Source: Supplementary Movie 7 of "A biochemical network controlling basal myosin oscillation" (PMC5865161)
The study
The authors film the basal side of the follicle cell epithelium in cultured Drosophila egg chambers and use genetics, modelling and optogenetics to ask how myosin II there is regulated by proteins such as the kinase ROCK.

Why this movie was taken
It is the control for an optogenetic experiment. LARIAT is a light-inducible trap for GFP-tagged proteins, switched on by blue light. The cell here is described as wild type and carries no LARIAT (label "No LARIAT"), but gets the same blue (488 nm) illumination, which both images GFP and serves as the light stimulus. ROCK-GFP reports the kinase; MyoII-mCherry reports the myosin II regulatory light chain. Three panels show the same field: left, merge (ROCK green, MyoII red); middle, ROCK alone in grey; right, MyoII alone in grey. Confocal focal plane about 1 µm beneath the basal surface; one frame every 30 s, clock from 0 to 20 min. Scale bar 5 µm.

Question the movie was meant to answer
In blue light without LARIAT, how do the distribution and intensity of the ROCK and myosin II signals behave over time?

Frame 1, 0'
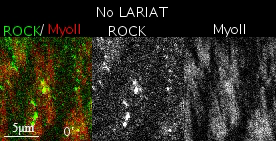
The basal side of the follicle epithelium, facing the basement membrane, carries parallel actomyosin bundles resembling stress fibres. In other work these bundles run around the egg chamber's circumference, and in mid-oogenesis their myosin rises and falls over minutes, squeezing the chamber so that it elongates. ROCK, recruited and activated by Rho1-GTP, phosphorylates the myosin regulatory light chain and inhibits myosin phosphatase, favouring filament assembly and contraction. LARIAT would cluster GFP-tagged ROCK under blue light and could pull it away from its normal sites. This cell lacks the trap, so the movie tests what ROCK and myosin do under illumination alone, including natural fluctuation and bleaching.

At the start, myosin II is already assembled into roughly parallel bands separated by myosin-poor gaps. The central band, about 3 µm wide and 11 µm long, is probably the middle of one cell's basal cortex, where ROCK and myosin concentrate in other work (PMC5399299). The bands cut off by the edges of the field probably belong partly to neighbouring cells, with the gaps marking borders, but no membrane marker shows this. ROCK is distributed differently: a weak, grainy signal plus a few compact clusters about 1 µm across. One cluster lies on the central band, where myosin is also locally brighter; others line its edge, perhaps near the cell border, with less overlap. ROCK clustering therefore does not require LARIAT. The partial overlap fits local activation of myosin, but one frame cannot show cause, and ROCK abundance is not kinase activity.

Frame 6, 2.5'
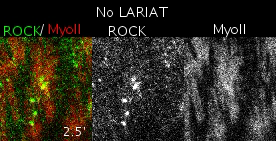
Neighbouring myosin bands are changing in different directions rather than rising or falling together. From about 1.5', the central band widens and brightens beside and above its ROCK cluster, while the myosin-rich patch at the lower right dims. The lower-right patch loses its diffuse ROCK as well, and faster, dropping by almost half while its myosin falls by about a fifth. These opposite changes argue against bleaching or a general light effect. They fit local control of filament assembly, probably in different cells, since basal contractions are not synchronous between follicle cells (PMC7961075); a slow tilt of the surface could add to the lower-right loss.

ROCK appears to exist in at least two pools. The compact clusters on and beside the central band hold their positions for the whole interval, so they are probably anchored or continually replenished. The looser patch at the upper left frays and largely disappears by 2.5', while weak grains gather at the upper right, as expected if that pool exchanges at the cortex. A faint ROCK haze around the central cluster at 1.5' coincides with the myosin gain, hinting at local activation. Where the upper-left patch faded, however, myosin rises by about a fifth before holding steady, so the two are not tightly matched at one moment, perhaps because filaments respond to ROCK with a delay.

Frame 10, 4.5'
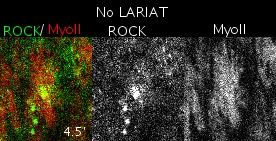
The central myosin band keeps strengthening while two bands around it disassemble. Its myosin fills in around the ROCK cluster, whereas the upper-left band fades progressively from 3' and the lower-right patch loses nearly half of what it held at the start, after its diffuse ROCK had already dropped. The lower part of the left band and the upper-right band gain myosin. The upper-right gain starts before 4', so it is real, although a downward shift of the whole field by about 1.4 µm between 4' and 4.5' also brings more of that band into view. The shift carries all the compact ROCK clusters together, so it is tissue or stage movement rather than transport.

The upper-left myosin loss follows the earlier ROCK loss there by about two minutes, which supports the lag suggested before: filaments probably outlast the kinase until phosphatase wins. Around the central cluster, ROCK spreads into a looser halo over the persistent myosin, consistent with continued local recruitment. The row of three discrete clusters keeps its spacing yet gathers no comparable myosin, so compact ROCK alone does not predict assembly; some may be inactive or vesicle-associated. Neither reporter shows uniform bleaching.

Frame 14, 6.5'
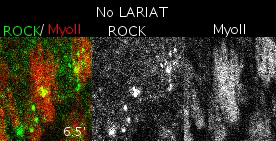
The central band is sustaining its myosin at a peak, and the upper-right band is building its own where ROCK is condensing. There, the loose ROCK grains that gathered earlier resolve into discrete foci along the band's near edge by 6–6.5', while its myosin becomes denser. The order, ROCK grains first and myosin gain later, fits local kinase recruitment driving filament assembly, although the earlier field shift complicates the comparison.

The lower-right myosin patch, nearly gone earlier, partly returns. Its diffuse ROCK rises by more than half from 5.5', as the myosin gain begins, so the loss was reversible, like a local pulse with its own ROCK recruitment. The upper-left band keeps fading. In the central band, the ROCK halo shrinks back to a compact cluster without evident myosin loss.

New compact clusters also appear without LARIAT: one beside the upper-right band's lower end at 5.5', which shrinks within a minute, and one at the lower left from 6'. Such sudden onset suggests rapid condensation or a ROCK-bearing structure entering focus.

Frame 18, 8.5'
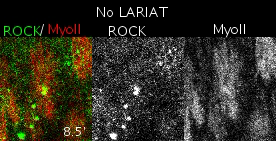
The central myosin band is now entering a disassembly phase while a lower-left band, probably in a neighbouring cell, gains myosin. The central band declines gradually from its 6.5' peak, by about a seventh at 8', then is clearly dimmer at 8.5', about a quarter below the peak; the remaining myosin is strongest around its ROCK cluster and toward the lower end. The loss comes about two minutes after the loose ROCK halo there shrank, repeating the lag seen at the upper left. The compact cluster persists throughout, so it is not enough to maintain myosin along the whole band. The upper-right and lower-right bands also dim in the last 30 s, together with the central one, so a small focus or imaging change probably exaggerates that step.

On the upper-right band, the ROCK foci disperse into grains by about 7.5', yet its myosin stays dense through 8', as expected if filaments outlast the kinase. At the lower left, a ROCK haze at 7' precedes the myosin gain from 7.5', and the newer cluster there compacts and persists, which makes a brief focus artefact less likely.

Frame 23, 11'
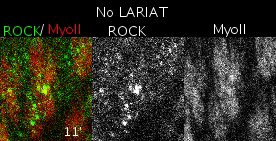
The central band passes through a trough and begins to reassemble: its myosin keeps falling to about a third below the 6.5' peak at 10', then strengthens by 11', most clearly beside and above its ROCK cluster. The disassembly that began near 6.5' thus runs for about 3.5 min before turning, like the falling half of an oscillation. Loose ROCK over the band begins to rise at 10', about half a minute before myosin turns upward at 10.5', and loosens into small satellites around the cluster by 11'. ROCK recruitment therefore slightly precedes this recovery too, though the first rise is small.

On the left, myosin spreads upward from the narrow lower band into a broader, more diffuse one from about 9', probably as new filaments assemble along it. Loose ROCK grains collect near its upper part, clearest by 10.5–11'. The upper-right band meanwhile loses some myosin, a few minutes after its ROCK foci dispersed.

The lower-left ROCK cluster shrinks from 9.5' and is nearly gone by 11', while the central cluster and row of three persist. Selective loss argues against bleaching and suggests local disassembly or departure from the focal plane.

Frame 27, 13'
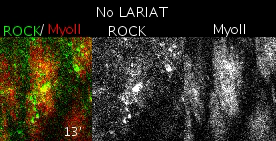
The central band is extending the recovery that began near 10.5'. It becomes denser by 12.5–13', especially above its persistent ROCK cluster. A loose ROCK cloud appears over this same stretch by 12', just before the strongest myosin gain, and another spreads below and to the left of the cluster by 12.5–13'. This fits local kinase recruitment reinforcing assembly already under way; feedback from myosin to ROCK is also possible.

The left band changes less. Its lower part loses myosin, while the upper part holds the level it reached by 11–12' even though the ROCK grains there have thinned. Its ROCK focus lower down also fades, so the left buildup stalls rather than spreading further.

The uppermost of the row of three ROCK clusters loosens into haze while the lower two remain, so these clusters are not permanently fixed. A compact cluster forms at the upper-right band's lower end by 12.5' and brightens by 13', near the earlier transient one; myosin in that band starts to rise at 13'.

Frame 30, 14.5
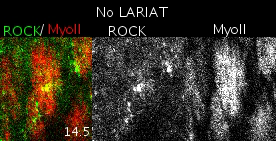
The central basal band is reaching its strongest myosin assembly so far, gaining steadily from 13.5' and filling nearly its whole length by 14.5'. The loose ROCK cloud above its cluster persists through 14' and then thins, while myosin is still rising. Kinase recruitment thus appears to lead and decline first, and the filaments probably keep accumulating while their light chains stay phosphorylated. This is the band's second rise, about 8 min after the myosin peak at 6.5', close to the 6–8 min period of a model of these oscillations (PMC4759631). By the earlier lag, it might weaken within a few minutes.

Below and to the left of the cluster, the ROCK cloud draws together into a short chain of foci by 13.5', then dwindles to a thin string along the band's edge, so loose and clustered ROCK probably interconvert.

The upper-right band continues the myosin gain that began at 13', within about half a minute of the compact ROCK cluster forming at its lower end, and the cluster has persisted. The lower-right patch strengthens too, without obvious local ROCK, while the left band stays weak. A uniform focus or illumination change would not produce that pattern.

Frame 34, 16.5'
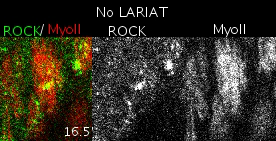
The central basal band is holding near its peak rather than clearly disassembling. Its upper stretch stays as dense at 16.5' as at 14.5', about two minutes after the ROCK cloud above its cluster thinned, which fits filaments outlasting kinase recruitment. Only the lower part thins, from about 15.5'. The central ROCK cluster breaks into a ragged row of spots by 16', then compacts again by 16.5', so it persists while remodelling.

The lower-right patch also loses myosin steadily and is faint by 16.5'. Over the same corner, even the diffuse ROCK background falls by about half, and the dark zone spreads toward the lower end of the central band. Joint loss of both reporters there suggests that the surface is tilting out of the focal plane, so neither the patch's fading nor the thinning of the central band's lower end can be read simply as disassembly.

At the upper-right band, ROCK accumulates: the cluster at its lower end enlarges, and grains gather over the band from 15'. Myosin there peaks at 15' and dims slightly by 16.5', so this later recruitment has not yet produced a gain.

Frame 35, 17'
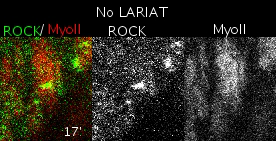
The central band's myosin falls along its whole length within 30 s, but much of this step is probably optical. The upper-right band and the lower patches dim in the same frame, the lower tail of the central band and the lower-right patch lose their sharp edges, and the ROCK image becomes abruptly noisier. The loss is steepest toward the lower right, at about 40%, against about 20% in the upper stretch of the central band and less than 10% on the left. A tilt of the basal surface out of the focal plane, with a change in imaging or display, fits this gradient. Some true disassembly of the central band is plausible after its peak and the earlier thinning of loose ROCK, but this frame cannot separate the two.

The central ROCK cluster remains compact and elongated. Its brightness cannot be compared safely across the step, yet its persistence still gives no sign that clustered ROCK tracks myosin along the band. The string of foci below it is reduced to one clear spot. On the upper-right band, ROCK persists in its lower cluster and gathers into a focus higher up, without a myosin gain.

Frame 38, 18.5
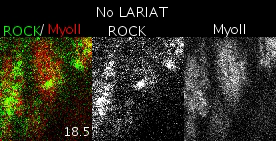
The left basal band, probably in a neighbouring cell, is now entering a new assembly phase as ROCK is recruited there in a large burst. A faint haze gathers at the band's lower part by 17.5', becomes a patchy accumulation by 18', and by 18.5' is dense below, with looser clumps extending upward. Myosin there broadens and strengthens from 18', most clearly beside the densest ROCK. ROCK thus seems to lead by about 30 s, though the two rises nearly overlap. This fits local Rho1-driven recruitment promoting filament assembly, with Rho1 activity inferred. The burst is local, because ROCK in the central band does not rise with it, so an imaging change does not explain it. The ROCK image has been noisier since 17', however, so the burst's size cannot be compared safely with earlier ones. Late recruitment does show that ROCK is still visible and mobile after 17 minutes of light.

Meanwhile, the central band keeps weakening, but gradually: its myosin changes little by 17.5', then becomes dimmer and more diffuse. Its ROCK cluster compacts and persists, while the spot below disperses. On the upper-right band, ROCK spreads from its cluster into grains higher up, still without a clear myosin gain.

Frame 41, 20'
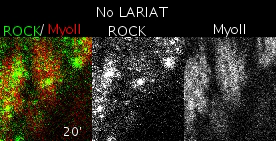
The left basal band is now in its strongest assembly phase. Its myosin fills in upward from 19' and is dense along most of its length by 19.5-20', following the ROCK burst that began near 17.5'. Meanwhile the kinase reorganises: the dense lower ROCK patch thins to a string and small foci, while the loose upper clumps condense into a bright cluster by 19.5'. Myosin keeps rising as the lower ROCK thins, consistent with filaments outlasting recruitment.

The central band stops weakening and holds a moderate level, with a faint ROCK haze above its persistent cluster. On the upper-right band, ROCK gathers into a compact, brighter cluster without a myosin gain, so clustering again does not predict assembly.

Over 20 minutes of blue light without LARIAT, then, ROCK and myosin fluctuate locally and recover wherever the basal surface stays in focus. The lower-right corner is the exception: both signals are lost there by about 17' and do not return, probably because it left the focal plane. In this one field, illumination alone neither visibly shuts down the contractile arrays nor hides late ROCK recruitment. Some bleaching could still be masked if the brightness was corrected or rescaled.

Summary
Follicle cells carry parallel basal actomyosin bundles. Active ROCK promotes myosin filament assembly by phosphorylating the light chain and inhibiting myosin phosphatase (known from other work). In this movie, myosin rises and falls band by band. The bands probably belong to a central cell and its neighbours, although no borders are marked; in other work, basal contractions are not synchronous between cells (PMC7961075). The central band peaks near 6.5', falls by about a third to a trough at 10', and peaks again at 14.5-15.5'. The upper-right band peaks at about 8' and 15'. These 7-8 min intervals are close to the 6-8 min period of a model of basal oscillations (PMC4759631), though each is a single interval. The upper-left band fades from 3', and the left band assembles strongly from 18' to 20'.

ROCK occurs as loose grains or haze and as compact clusters. Loose ROCK over a band rises and falls before its myosin, by about 1.5-2 min in the central and upper-left bands, 1-1.5 min at the upper right and 0.5 min at the lower left. Even the central recovery at 10.5' follows a small ROCK rise at 10'. Filaments probably outlast the kinase until phosphatase wins. The central compact cluster persists while its band rises and falls, so clustering alone does not set myosin level.

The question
In blue light without LARIAT, both proteins stay dynamic, with local rises and falls and no sustained loss where the surface stays in focus. Central myosin is stronger at 6.5', 14.5' and 20' than at 0', and the left band recruits ROCK and myosin after 17'. ROCK clusters are present at 0', so they do not require LARIAT. In the companion LARIAT movie, by contrast, ROCK gathers into many bright clusters and myosin in that cell is faint by 20'.

The movie answers the descriptive question well for this field until about 16.5'. After that, the lower-right corner loses both signals, probably by tilting out of focus, and the ROCK image becomes abruptly noisier at 17'. The sharp central drop at 17' is therefore partly optical, and ROCK brightness before and after it is not comparable. Whether blue light is harmless is answered only partly: there is no unilluminated comparison and there are no replicates, and a bleach correction, as used in a closely related study (PMC5399299), could hide bleaching. The field also shifts by about 1.4 µm between 4' and 4.5'.

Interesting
1. Loose ROCK tracks myosin gains better than compact clusters do (3-6.5', 10-14.5', 17.5-20'). Clusters may be inactive, stored or vesicle-bound kinase. Moderate confidence in the pattern, low in the cause. Test with FRAP, a membrane or endosome marker, a Rho1 activity sensor and phospho-light-chain staining.

2. The lower-right myosin patch returns at 5.5-7.5' with a clear rise in diffuse ROCK, but strengthens again at 14.5' with little visible ROCK. The second pulse could use another kinase, altered phosphatase activity or ROCK lying outside the focal plane. Low confidence, because that corner is losing focus. Test with z-stacks, acute ROCK inhibition and phosphatase perturbation.

3. The left band assembles while the central band is lower (17.5-20'). Independent oscillators in neighbouring cells are the simplest reading; coupling through tension or competition between bundles of one cell is possible. Low confidence from one exchange that overlaps the imaging change. Test with a membrane marker, cross-correlation across many cells and laser cutting of one band.

